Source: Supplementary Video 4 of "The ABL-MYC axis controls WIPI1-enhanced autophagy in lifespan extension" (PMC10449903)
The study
The authors examine how the autophagy protein WIPI1 is regulated and what it does, using human cell lines and C. elegans. One part looks at tunnelling nanotubes (TNTs), thin bridges connecting cells, in cultured human U2OS osteosarcoma cells.

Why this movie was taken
It is the live-imaging part of the TNT work. The cells stably express GFP-WIPI1 (green). WIPI1 binds the lipid PI3P; the authors read bright green puncta as WIPI1-decorated autophagic membranes, over a diffuse GFP signal. Grey is brightfield. Single panel, Airyscan superresolution GFP merged with brightfield. The paper says a TNT connects two cells in this field. Cells were imaged at 37 °C after 24 h of either starvation or full medium; which one applies here is not stated. The printed clock runs from 0 to about 29 min; the methods give intervals of 30 to 60 s. Scale bar 20 µm.

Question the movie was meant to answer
Where are GFP-WIPI1 puncta in the cells and in the bridge between them, and what, if anything, do they do over about 30 min?

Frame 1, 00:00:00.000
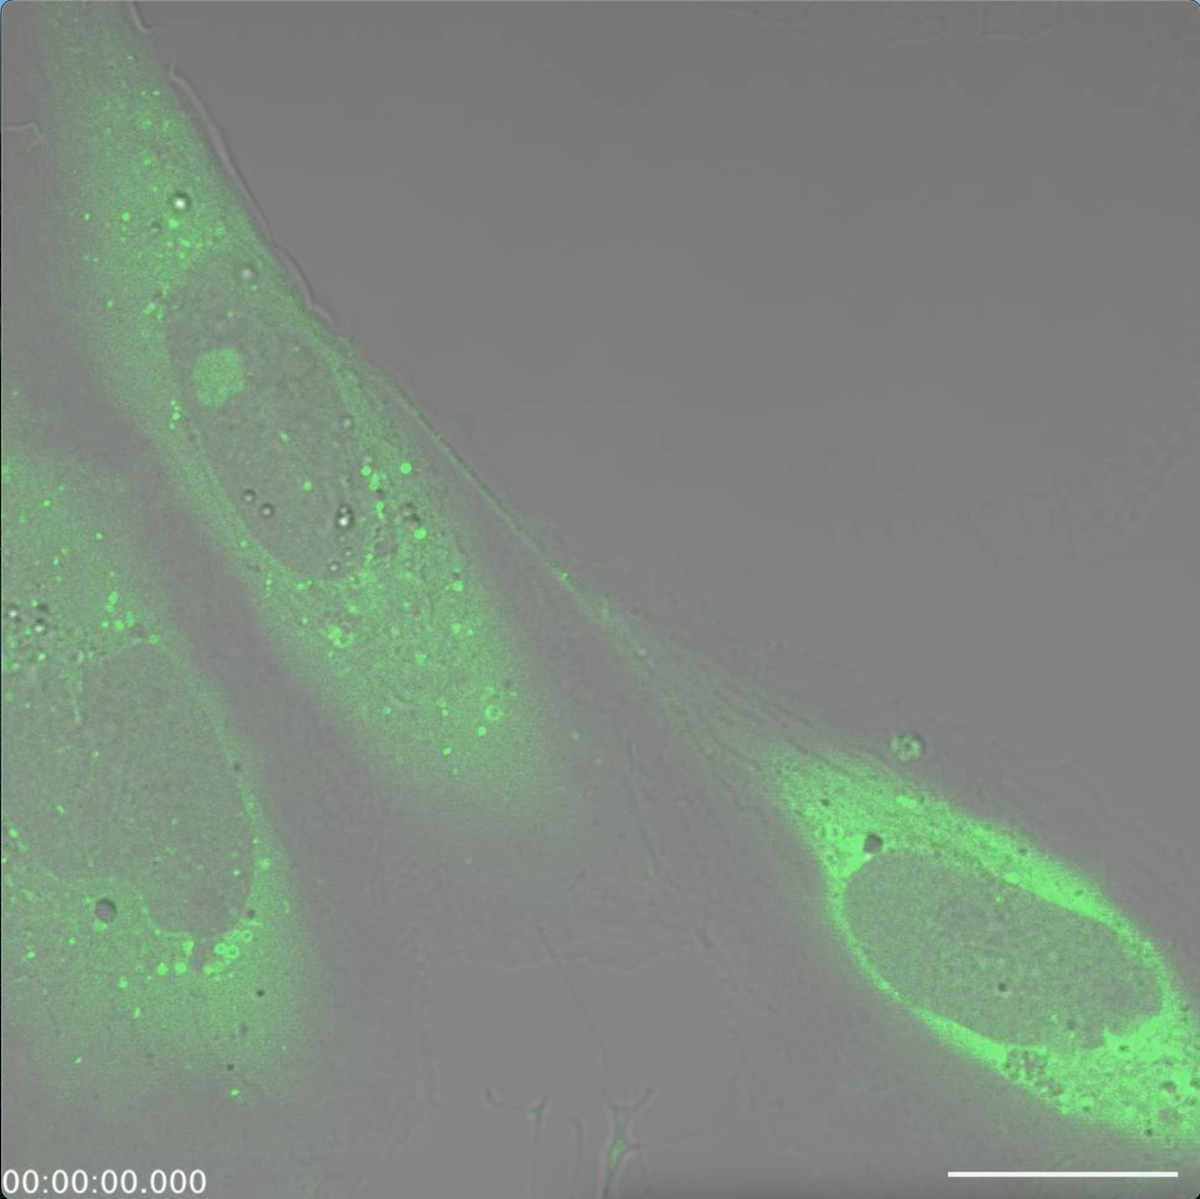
These U2OS cells carry GFP-WIPI1, a β-propeller protein that cycles between the cytosol and membranes. When the lipid kinase VPS34 makes PI3P on a forming autophagosome, WIPI1 docks there, concentrating the diffuse pool into a punctum. Work elsewhere also places WIPI1 in endo-lysosomal membrane fission (PMC9108610), so a punctum alone does not prove an autophagosome. TNTs are typically actin-based bridges that can carry vesicles and organelles between cells. The movie asks whether WIPI1-decorated membranes occupy such a bridge, and whether they move.

At the start, the two cells on the left already hold many WIPI1 puncta, clustered mainly around their nuclei, plus small rings that are probably WIPI1 coating the surface of larger vesicles. The right-hand cell has a much brighter cytosolic pool, probably from higher reporter expression, and it drowns most puncta at this display setting. The same recording shown at lower gain (the paper's Supplementary Video 5) reveals a dense cluster of bright WIPI1 rings and puncta between its nucleus and its tapered end, and an intense arc lining the far end of the nucleus. So this cell does not lack WIPI1 membranes. Its nucleus contains less WIPI1 than its cytoplasm.

This cell tapers toward the upper cell into a thin strand running along that cell's flank, presumably the reported TNT. The strand carries faint WIPI1 signal, at least two small bright spots midway and a fainter one on the flank. One frame cannot show whether they travel, or whether the strand is open at both ends.

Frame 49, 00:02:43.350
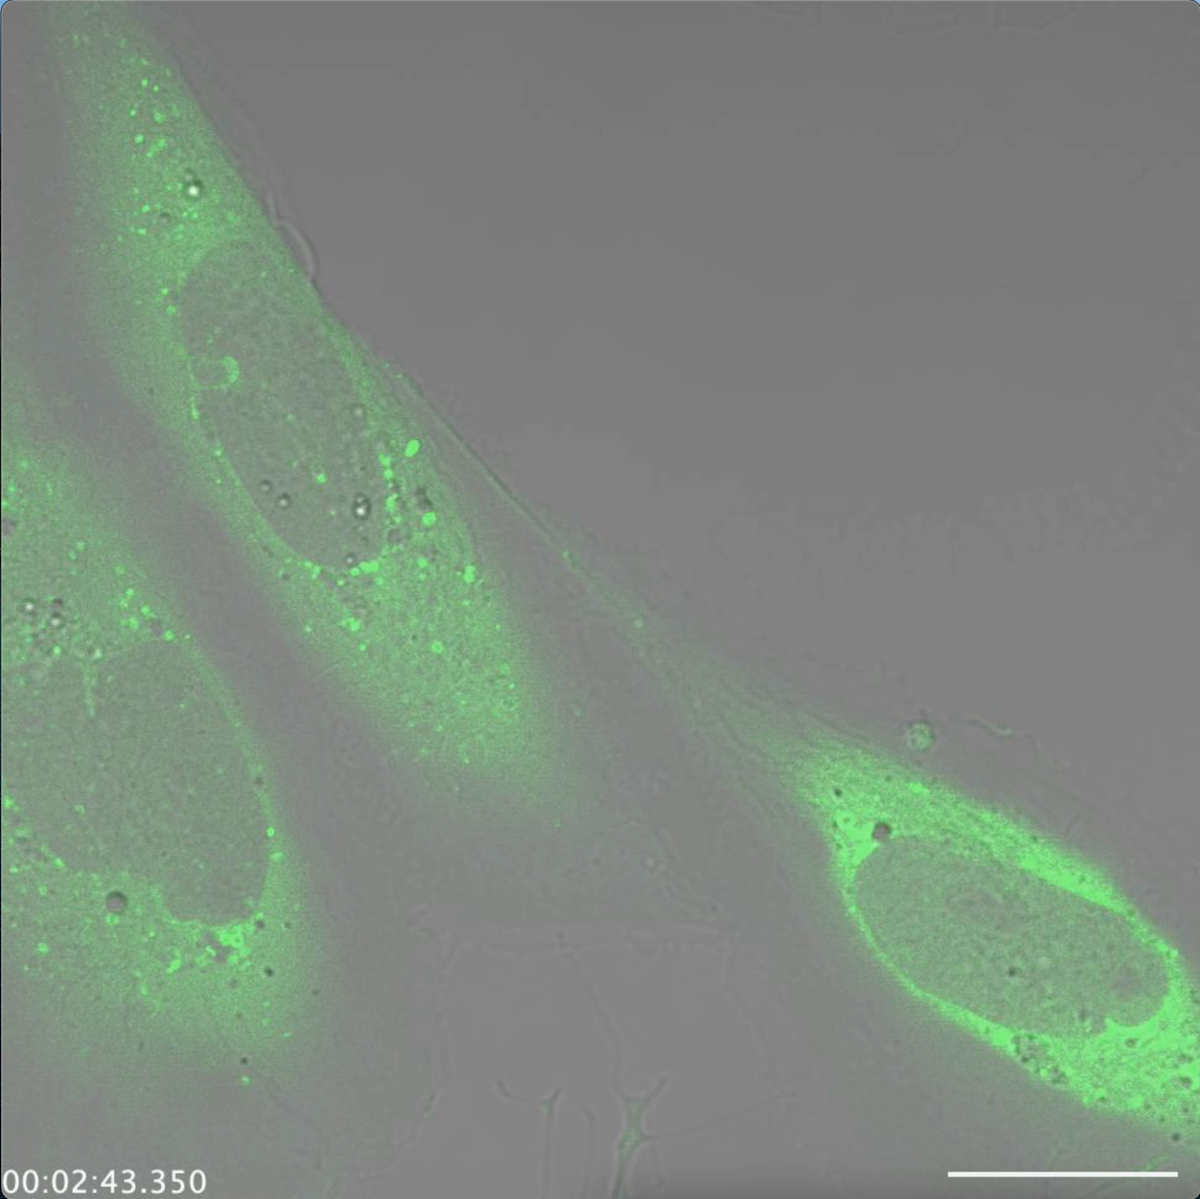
A WIPI1 punctum is moving along the bridge toward the right-hand cell: the bright midway spot of 0:00 becomes a short streak at 0:54 and a compact spot again by 1:49, about 8 µm further on by 2:43 after drift is removed, or nearly 3 µm/min. A second, fainter punctum on the upper cell's flank advances about 3 µm the same way by 1:49. A weaker spot already lay ahead at the start, so identity over one-minute gaps is likely rather than certain; at 2:43 another punctum sits near the first one's starting point. The direction is toward the base of the process that the right-hand cell sends out, and the speed lies within the 1-5 µm/min cited for actin retrograde flow along protrusions (PMC2518865), so cargo riding that flow is one guess; slow motor transport is another.

In the two left-hand cells WIPI1 is probably cycling on and off membranes quickly, because their puncta are reorganised within three minutes. Beside the upper nucleus, one of the largest puncta becomes bigger and elongated, through membrane growth, more docking, or two vesicles touching. In the lower-left cell, distinct rings below the nucleus give way to an irregular bright cluster.

A patch of WIPI1 within the outline of the upper nucleus shrinks steadily from a filled disc to a small crescent. It began about as bright as the cytoplasm, so it is probably a cytoplasmic pocket indenting the nucleus, deforming or slipping out of focus.

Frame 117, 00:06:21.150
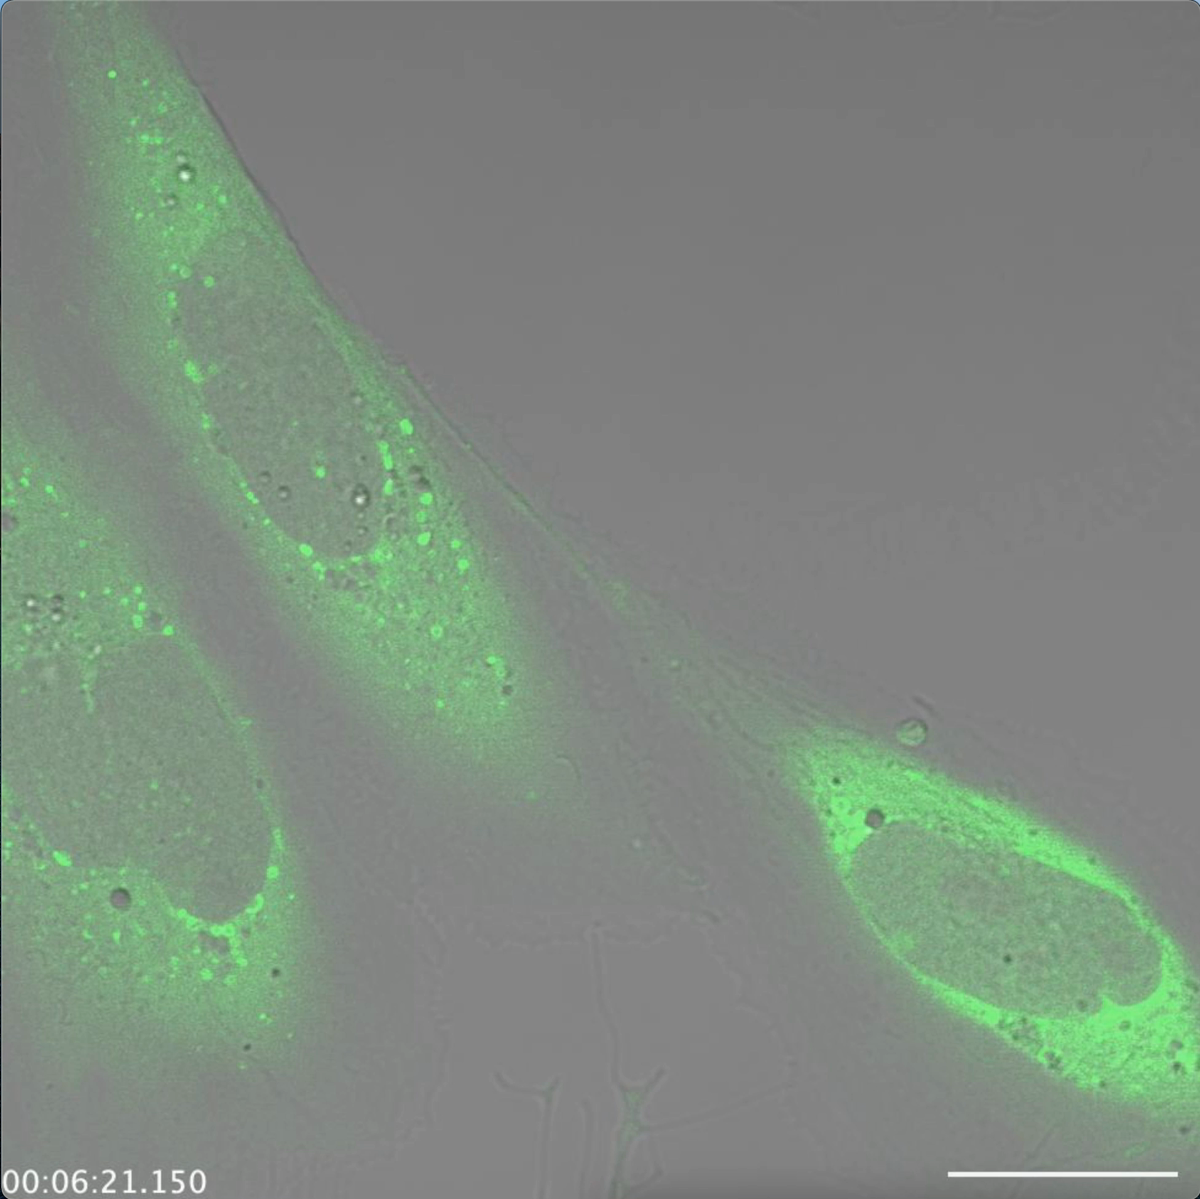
WIPI1 membranes in the two left-hand cells grow somewhat larger and rounder, many lined up along the nuclear envelope. The number of distinct bodies hardly falls (about 60 stay detectable in the upper cell, 57 become about 50 in the lower-left one), while their average area rises by roughly a fifth to a third. In the lower-left cell, the irregular cluster below the nucleus breaks up stepwise into separate puncta and small rings. In the upper cell, beads of WIPI1 now stand out along both flanks of the nucleus. Vesicle growth or some fusion could produce this, as could a small focus shift that brings a different layer into view.

The WIPI1 patch over the upper nucleus dwindles to almost nothing. In the right-hand cell, a faint one appears inside the nuclear outline and spreads, while a notch of cytoplasm at the far end of that nucleus deepens. Together these favour cytoplasm indenting a deformable nucleus.

In the strand, the travelling punctum probably continues as a granule visible in brightfield with only weak WIPI1. It moves about 5 µm further toward the right-hand cell between 2:43 and 6:21, making about 13 µm since the start (2 µm/min). Another pale granule rested near this stretch earlier, so the hand-over at about 3:38 is not certain. The weaker WIPI1 could mean protein coming off the granule or the granule leaving the section.

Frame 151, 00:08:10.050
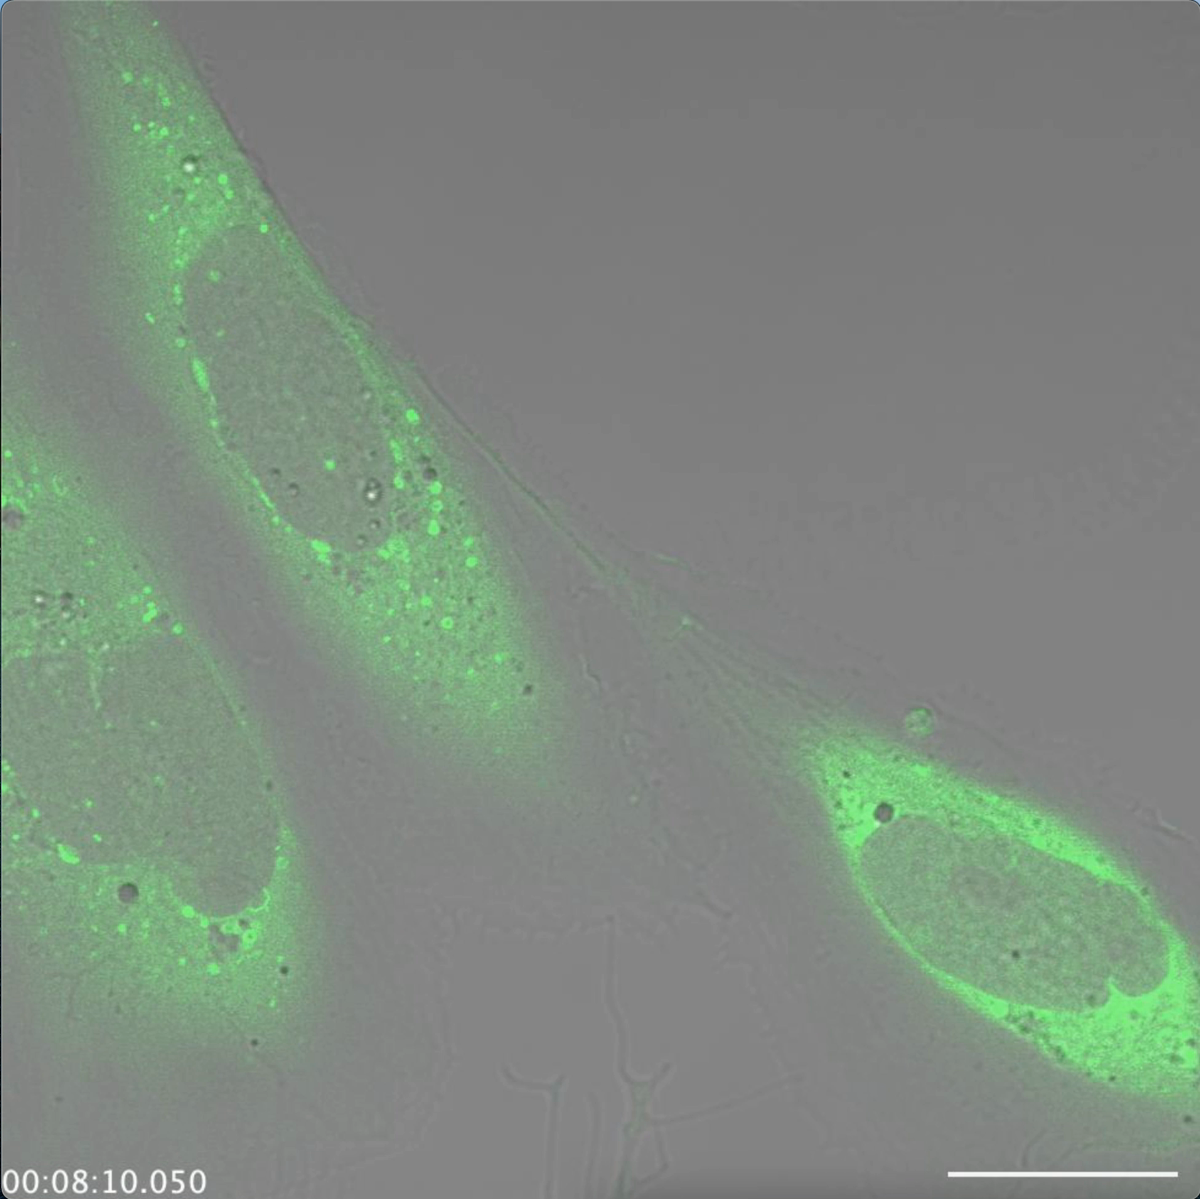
WIPI1 membranes in the left-hand cells stay concentrated along the nuclear envelope, but they keep changing shape and grouping. In the upper cell, a body on the nuclear flank draws out into a spindle and neighbouring beads become an almost continuous line, suggesting close docking, fusion or squeezing between nucleus and cytoplasm. In the lower-left cell, fewer puncta remain below the nucleus, and a curved WIPI1 profile is now visible at its edge. WIPI1 release or vesicle movement could explain this, as could a focus change, since the strand has also sharpened.

The faint WIPI1 patch in the right-hand nucleus fades away, while the notch remains, narrower at its tip. The patch was therefore probably a shallow, transient indentation or a slice through one.

In the strand, the travelling granule is still recognisable in brightfield at 7:16, about 1 µm further toward the right-hand cell, but it no longer carries detectable WIPI1. A different WIPI1-bearing granule is bright by 8:10 where the strand fans into the right-hand cell, with fine processes radiating from it. A WIPI1 spot lay about 2 µm behind that point at 7:16, so it too may be moving the same way, though one step cannot settle that.

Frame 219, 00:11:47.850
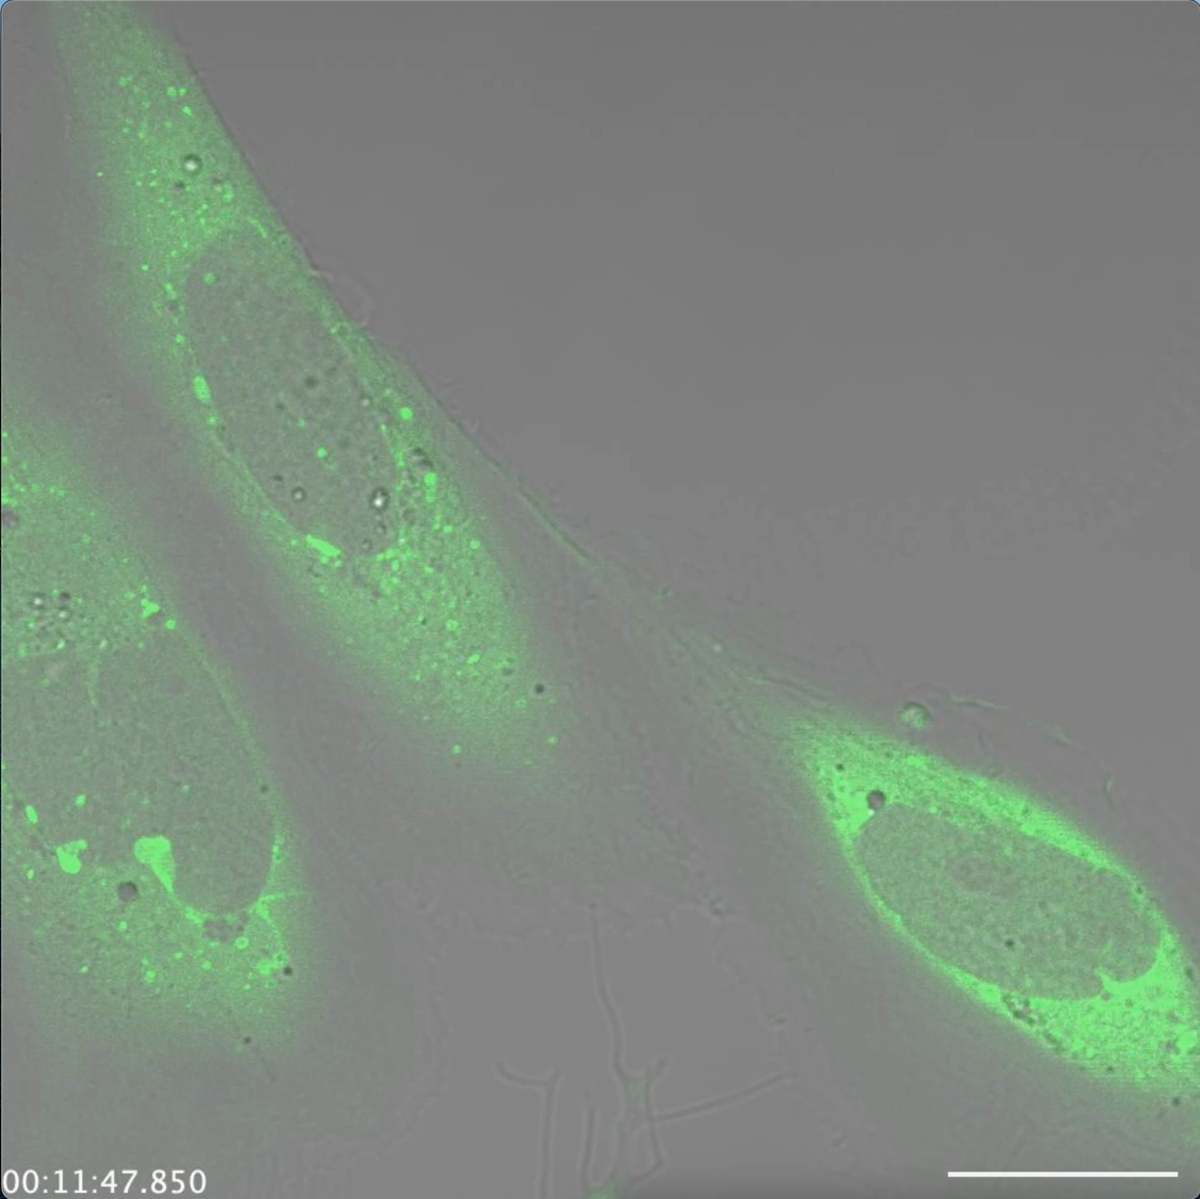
WIPI1 in the lower-left cell builds a large body at the nuclear margin from a membrane already there. At 9:04 a thin WIPI1 arc hugs the nuclear edge; by 9:59 a broad body about 6 µm long, its head 3-4 µm wide, rises from that arc and tapers back into it. This is larger than an omegasome, about 1 µm across at its widest elsewhere (PMC9562894), and far brighter than the surrounding cytosol, so not simply a cytoplasmic pocket. The continuity with the arc favours a WIPI1-coated membrane sheet seen first edge-on and then more face-on, by bending, growing or entering the section, over a cluster of vesicles. It then narrows into a tail along the nuclear edge, while a second cluster nearby enlarges. In the upper cell, beads thin out beside the nucleus and the elongated body at its lower pole persists.

In the strand, the WIPI1-bearing granule near the fan moves about 4 µm toward the right-hand cell between 8:10 and 10:53, about 1.4 µm/min, then stops, its WIPI1 fading. At 11:47 an elongated WIPI1 streak lies on a fibre about 5 µm ahead and another spot lies behind. The authors' tracking (Supplementary Video 5) runs on to that streak, but the halted granule is still visible, so the streak is probably a different object. The right-hand nucleus's notch briefly lengthens around a lobe, then shortens, again fitting a flexible envelope.

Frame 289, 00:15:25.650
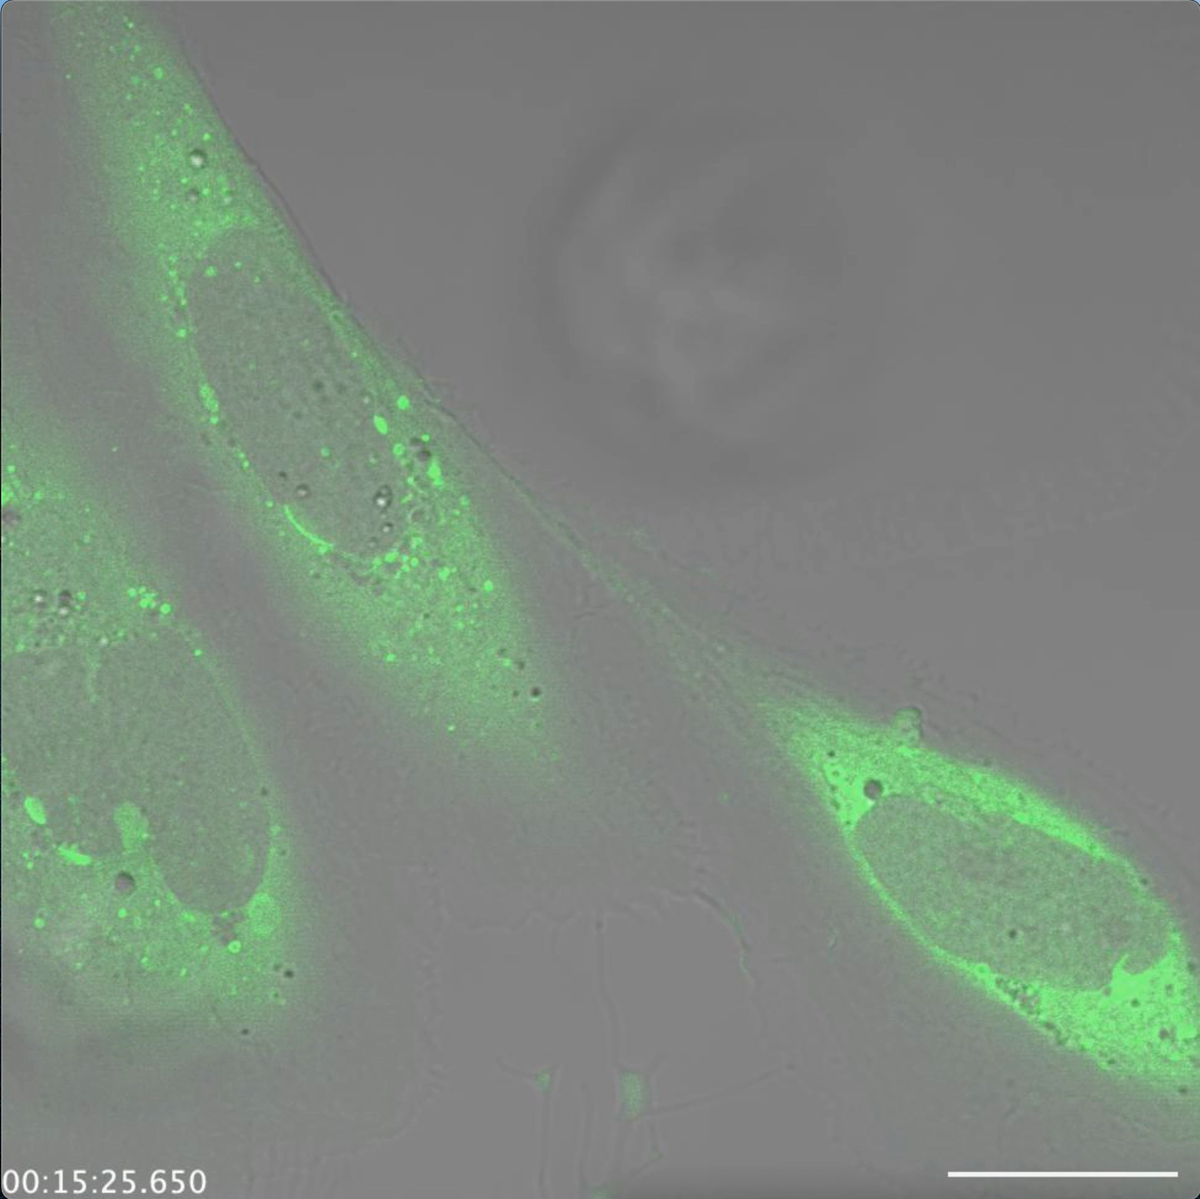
The lower-left cell loses its large, intense WIPI1 accumulation at the nuclear margin: the body shrinks and changes shape, then by 15:25 only a dim patch remains, not much brighter than the cytosol. Neighbouring WIPI1 bodies stay bright, so bleaching does not explain it. WIPI1 may have come off as PI3P was consumed, or the bright membrane may have left the optical section, exposing cytoplasm in a nuclear fold. A second dim, rounded patch appears beside the nucleus's lower tip, resembling the earlier pockets. The adjacent cluster flattens into a streak.

In the upper cell, the elongated body at the nucleus's lower pole becomes a thin arc following the envelope by 13:36 and stays so, suggesting a membrane sheet or tubule moulded to the nucleus. Larger bodies gather on its opposite flank.

The strand's granule stays parked near the fan, within 1 µm, from 11:47 to 15:25. Its WIPI1 is weak, and a second WIPI1 spot sits beside it at 13:36 and is then gone. The authors' track reaches the right-hand cell's margin by 13:36, but no spot bridges that gap at 12:42 and a WIPI1 punctum already sat at that margin from 9:04, so arrival is not shown. The right-hand nucleus's notch broadens into a hook.

